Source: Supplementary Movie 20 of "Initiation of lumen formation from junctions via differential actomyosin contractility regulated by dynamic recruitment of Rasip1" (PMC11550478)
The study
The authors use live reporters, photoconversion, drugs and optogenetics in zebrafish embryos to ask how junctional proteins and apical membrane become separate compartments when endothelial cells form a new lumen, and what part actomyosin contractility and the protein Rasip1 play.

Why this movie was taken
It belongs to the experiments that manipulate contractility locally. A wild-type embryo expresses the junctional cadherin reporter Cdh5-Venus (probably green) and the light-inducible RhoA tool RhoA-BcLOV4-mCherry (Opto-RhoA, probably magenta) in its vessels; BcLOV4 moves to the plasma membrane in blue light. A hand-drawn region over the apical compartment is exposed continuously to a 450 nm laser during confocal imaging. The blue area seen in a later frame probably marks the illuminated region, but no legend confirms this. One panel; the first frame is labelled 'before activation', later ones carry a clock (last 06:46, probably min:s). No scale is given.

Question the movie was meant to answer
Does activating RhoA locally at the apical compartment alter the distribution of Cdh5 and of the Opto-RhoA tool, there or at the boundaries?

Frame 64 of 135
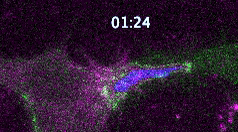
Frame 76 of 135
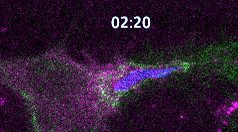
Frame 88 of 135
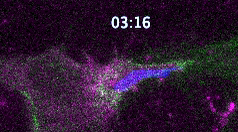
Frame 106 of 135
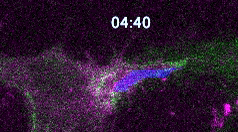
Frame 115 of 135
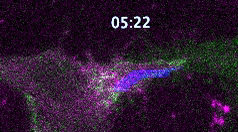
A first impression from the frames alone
The junctional tip retreats toward the tool-expressing cell, as if pulled from one side. Frames: the Cdh5 tip creeps toward the cell body, plainly between 01:52 and 02:20, and its leading edge ends about 15% of ring length back, while the distant junction moves little. The tongue of Opto-RhoA withdraws with it. Opto-RhoA is a small fraction of that level beyond the tip. Inference: contractility raised in only one partner would make the shared junction move toward that cell; few in vivo lumen experiments would isolate one side. Natural end remodelling is possible, although the notes cite no more than about 6% retreat in an untreated ring.

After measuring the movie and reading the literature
Junction tip retreats, but untreated rings do too
In one zebrafish vessel, one end of the ring of cell-cell junctions drew back by about a seventh of the ring's length while a light-activated contraction switch was on, but ends moved as far in two of three measured movies without the switch, so this movie cannot show that one cell is pulling.

The cause cannot be tested here: no light-only embryo, no movie with the tool in the other partner, no myosin label, and one image before activation. What follows is one ring in one embryo.

A Cdh5 ring tapers to a bright tip where a tool-rich cell meets a neighbour with hazy Cdh5. The first reader proposed that RhoA activation pulls this tip from one side. The movement itself is confirmed. The leading edge goes from x=195 to 181-182 by 06:46, 13-15% of ring length, while the distant junction stays within a pixel. The Opto-RhoA tongue withdraws too, noisily at the end, and the neighbour's tool is near background.

The retreat is gradual, slightly faster early, and without a step at 01:52-02:20. The compact focus becomes a line while the lower arm joins further left, so part of the movement is two arms closing. The opposite end moves outward by about 5 px, leaving only 7% whole-ring shortening.

Untreated rings decide how far this can be read. An inward move at least as large occurred at 2 of 6 ends, in 2 of 3 measured movies. In Movie 13 the broad left end moved about 17% in five minutes. In Movie 15 the ring shortened 23% in about 6.5 minutes, with drift added. The reader's ceiling of about 6% for untreated rings is therefore wrong. Evidence on the other side: four of six ends did not retreat, including both in Movie 7; Movie 5 shows none by eye; and the Movie 13 end partly returned, whereas this tip did not within 406 s.

The nearest paper, PMC11564304, describes oscillatory constrictions and loop retraction in wild type, and straightening of junctions by the same tool in krit1 mutants. What remains new is one uncontrolled example with a direction. The source paper shows this embryo in Fig. 7H for Cdh5 clusters and fuzzy boundaries and does not mention the tip. Fig. 8F,G, S8B and S9 do not measure it either. A referee called the effect very limited.

I infer that ordinary remodelling of a ring end suffices. Pulling by the activated cell stays possible because the tool gathers myosin elsewhere, but the lit region ends about 18 px short of the tip. A baseline, light-only embryos and mosaics with the tool in either partner would decide it.

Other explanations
(1) RhoA contraction in the tool-rich cell pulls the shared tip (about 28%). Needed tests that cannot be run here: light-only embryos, pre-activation baseline, tool in the other partner, ROCK inhibition. For: tongue and tip retreat together, neighbour tool near background, myosin clustering elsewhere, no such move at 4 of 6 untreated ends. Against: no onset step (although only one earlier image exists), region ends at x=177, about 18 px short of the tip, no myosin label. (2) Closing of the two arms at the tip: seen as a shape change, compatible with either cause. (3) Neighbour extends over the cell by junction-based lamellipodia (about 8%): such structures last a median 6 min (PMC6119192); no membrane or actin label here. (4) Drift, focus or bleaching as the whole cause (under 5%): left junction fixed; local tilt could add a few pixels.

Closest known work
Nearest, PMC11564304 (opened in passages): same vessel, same RhoA-BcLOV4-mCherry tool, 450 nm region. Reports oscillatory constrictions in wild type, retraction of one of two loops in twisted wild-type rings, and Opto-RhoA straightening and untying of junctions in krit1 mutants. Left as new: only one unexplained example of a wild-type ring end moving toward the tool-rich cell; direction by partner is not treated in the passages I read. PMC6119192 (opened in passages): oscillating junction-based lamellipodia at ring poles, with partners separated by mosaic photoconversion; elongation rather than RhoA retreat. PMC10393062 (opened in passages): optogenetic Rho activation contracts cultured endothelial cells and opens gaps; not in vivo. PMC5309899 and PMC5477492 (abstracts only): local RhoA raises traction or tension in cultured cells.

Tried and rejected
Ring extent at a low threshold (0.35) took in the neighbour's haze and failed to show the retreat (right end 214 throughout); at 0.45 it was noisy, 197 to 187; I rely on 0.55 and on a local ridge edge. Magenta dots were rejected as landmarks because they move or change. Red-channel registration shifts up to 3.5 px and returns, following signal redistribution, so the left-field green registration was used. The first Movie 15 run failed and was redone; later upper-end readings are clipped at y=15 and not used. Movie 7 left-end readings are limited by the crop for the first ten images and noisy. At threshold 0.55 the Movie 13 right end jumps because the dim arm drops out; the 0.45 readings were used.

